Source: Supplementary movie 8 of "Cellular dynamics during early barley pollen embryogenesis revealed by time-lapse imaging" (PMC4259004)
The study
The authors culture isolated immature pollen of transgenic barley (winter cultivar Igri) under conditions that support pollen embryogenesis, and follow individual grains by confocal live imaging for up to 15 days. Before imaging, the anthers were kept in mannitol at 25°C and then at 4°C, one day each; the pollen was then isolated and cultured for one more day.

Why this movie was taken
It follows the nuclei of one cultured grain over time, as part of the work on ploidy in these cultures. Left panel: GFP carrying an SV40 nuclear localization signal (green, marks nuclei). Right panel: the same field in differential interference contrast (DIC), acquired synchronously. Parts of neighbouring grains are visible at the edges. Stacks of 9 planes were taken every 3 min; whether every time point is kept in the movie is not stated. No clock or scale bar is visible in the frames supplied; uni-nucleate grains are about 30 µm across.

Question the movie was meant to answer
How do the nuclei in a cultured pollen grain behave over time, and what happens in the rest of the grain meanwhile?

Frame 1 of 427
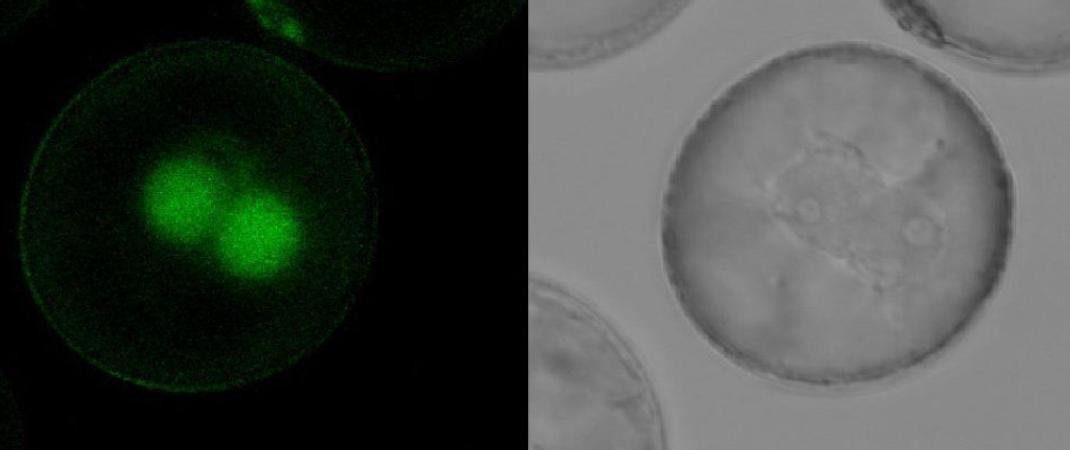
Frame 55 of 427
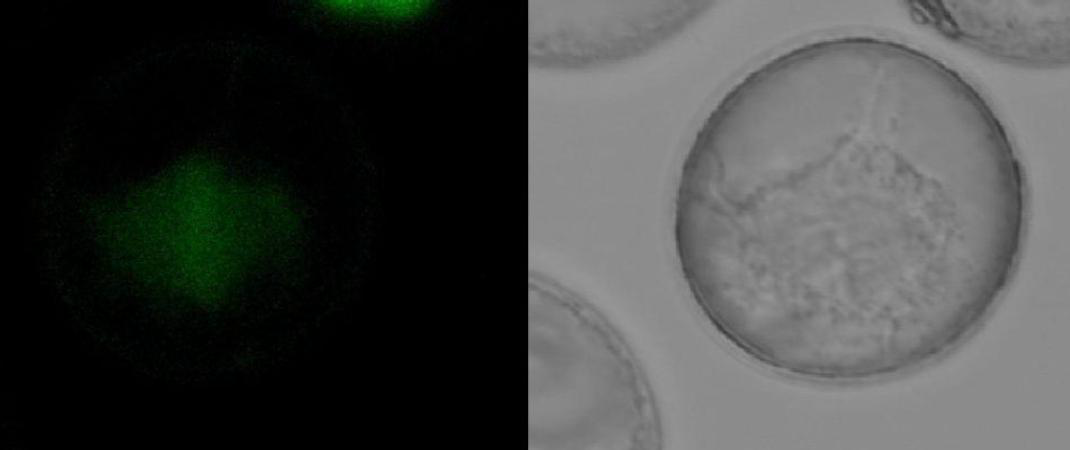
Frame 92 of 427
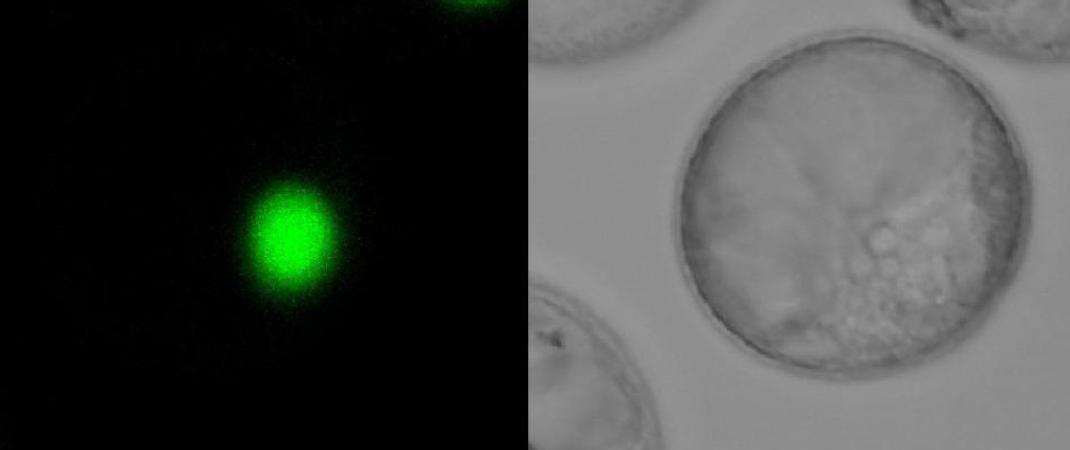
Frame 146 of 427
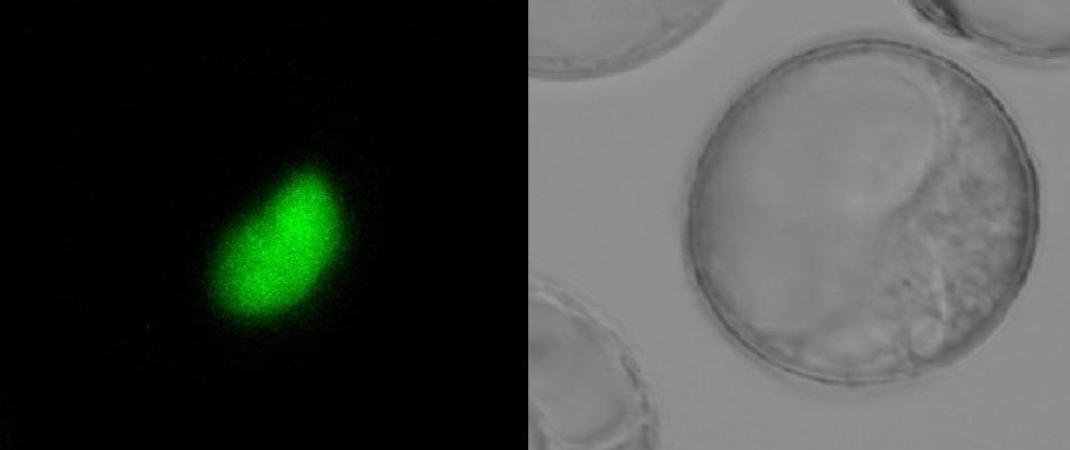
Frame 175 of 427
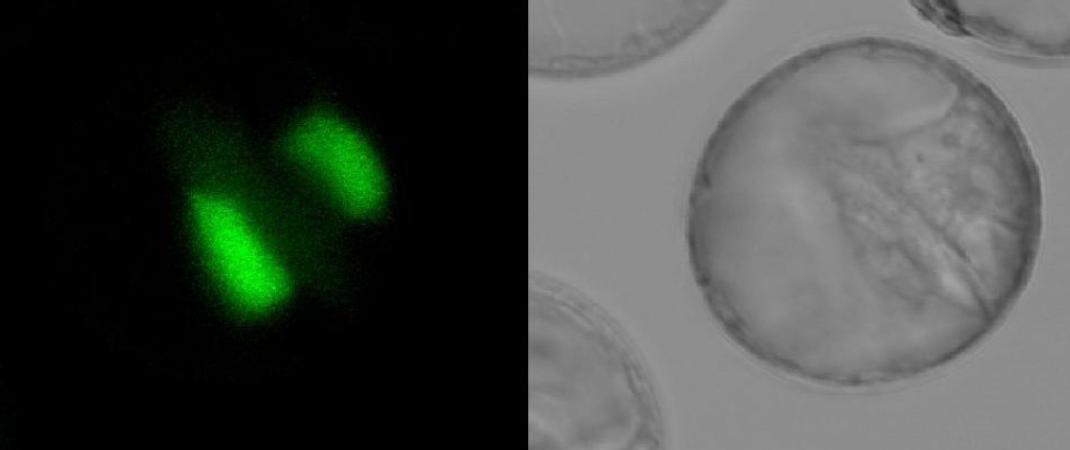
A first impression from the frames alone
The first filmed mitosis, after probable fusion, is several times slower than the later ones. Seen with the notes' timings: the reporter disperses at about frame 48, is still diffuse at 55, shows only two faint sites at 61, and is in nuclei by 64-74. In the second mitosis it disperses at 167 and daughter bands are visible by 171. In the third it disperses at 267-268 and daughters are bright by 275. The reporter-release phase was therefore about three times longer in the first. Inference: a merged nucleus may need extra time to build a bipolar spindle, or envelope closure and import may be slow after stress. The slow division is also the one with no evident wall. The next division, possibly also of a merged pair, was fast, so merging alone does not explain the delay.

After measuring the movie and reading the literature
A slow first filmed division in barley pollen
In one cultured barley pollen grain the first filmed division took about 80 minutes from nuclear opening to two new nuclei, against 20-30 minutes for the next two; other grains in the same paper fill the range between, and the cause is not known.

The cause could not be tested: there is no chromosome or spindle label, and only a few grains per kind. What is seen is the timing.

In the main grain the nuclear reporter spreads out between frames 47 and 48, shows a median band at 52-58, a gap at 60 and two daughter sites at 61-62. The next division takes 3 frames from release to sites, the third 4-5. One automatic rule gives 15, 4 and 4. Most of the excess comes before the sisters separate; re-import is also about twofold slower.

Uneven frame retention is ruled out as the cause. Figure 6 shows this grain with time stamps that all differ by multiples of 6 min, and one constant rate puts the panels within about a frame of the matching movie stages by eye. The phases lasted about 78, 18 and 24-30 min by eye, or 90, 24 and 24 by rule.

Movie 4 is the same acquisition shifted by 18 frames (background correlation 0.978). A neighbour there took 13 frames, then about 8-10 twice; other grains took 5-10. Movies 2, 3 and 6 range from 3 to 9. In all, 2 of 16 scored divisions reach 13 frames. The main grain thus holds one value at the top of a broad range and two at the bottom, and ordinary variation is the leading reading, at about even odds.

Evidence against that reading is the order. Of five lineages with at least two scored rounds, the earliest was longer by more than two frames in three, about equal in two and clearly shorter in none. Slower early divisions therefore remain possible. But movie 3's single division was quick, movie 2 shows no change, and by the authors' count the slow division here is already the second mitosis.

Nuclear merging is a poor explanation. Of three divisions of apparently merged nuclei, one was slow; the next in the same grain was the quickest, and movie 4's central grain took 6 frames. The other 13-frame division had no merger seen before it, though that grain is cut by the frame edge.

The paper shows the panels but gives no mitotic duration in what I read. Figures 3 and 6 use different time zeros for one acquisition, so absolute culture age is unclear, though intervals are not affected. Variable spindle-assembly time is known from live maize meiosis. I found no paper timing mitosis after nuclear fusion in pollen embryos, in a limited search. What is left as new is a set of durations in a handful of grains.

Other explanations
1. Earlier divisions in culture are slower, e.g. stress recovery or scanty cytoplasm (about 30%). For: 3 of 5 lineages above. Against: movie 2 equal; the only scored division of movie 3 is short (3-4 frames); movie 4's central grain, its first scored, is 6. By Fig 6's count the main grain's slow division is the second mitosis, not the first. "First filmed" is not "first": the lower-left grain's history is also unseen, and it is cut by the frame edge.
2. Delay because two nuclei had just merged (about 10%). For: the 1n+1n merger finishes hours before release and the excess precedes separation. Against: of 3 divisions of nuclei that look merged, 1 is slow (main 1); main 2, a 2n+2n merger by Fig 6, is the fastest; movie 4 central, two-lobed then round, takes 6 frames. If the lower-left grain's second division is also of a rejoined nucleus, as it appears, the count is 1 of 4. Its 13-frame first division has no seen merger.
3. Uneven frame retention: rejected (<2%) by Fig 6; Figs 2, 3 and 5 give the same rate for movies 2, 4 and 6.
4. Dim reporter hiding early re-import (<3%): band, gap, then sites appear in order; may add 1-2 frames.
5. Slow envelope closure or import as the main cause (about 5%): a twofold slowing is seen, but most excess comes earlier.

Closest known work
Nearest opened: PMC4259004 (source): same grain, fusions and divisions with stamps; left as new is only the measured durations and the comparison between divisions. PMC9031645 (opened in excerpts): live maize meiosis, highly variable spindle-assembly timing, about 61% wrong shapes corrected before anaphase. Same: variable pre-anaphase time in a cereal without centrosomes; differs: meiosis, tubulin label, no fused nuclei. PMC11843592 (opened in excerpts): Brassica microspore-embryo time-lapse; no mitotic durations in the excerpts. PMC7877541 (abstract opening only): mitotic duration and spindle/cell size; not fused plant nuclei.

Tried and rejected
Stage-shift registration to align movies 4 and 8: failed (best correlation 0.115 at a wrong offset; signs inconsistent); background brightness gave the alignment. DIC decorrelation as a clock: uninformative, set by cytoplasm state. Flicker period: may alias, superseded by stamps. Slow division means no wall: not a rule, since the left cell of main division 3 and movie 3's division were quick with daughters staying together. Dropped from the first version: "about 31 h into imaging", because Figs 3 and 6 use different zeros.

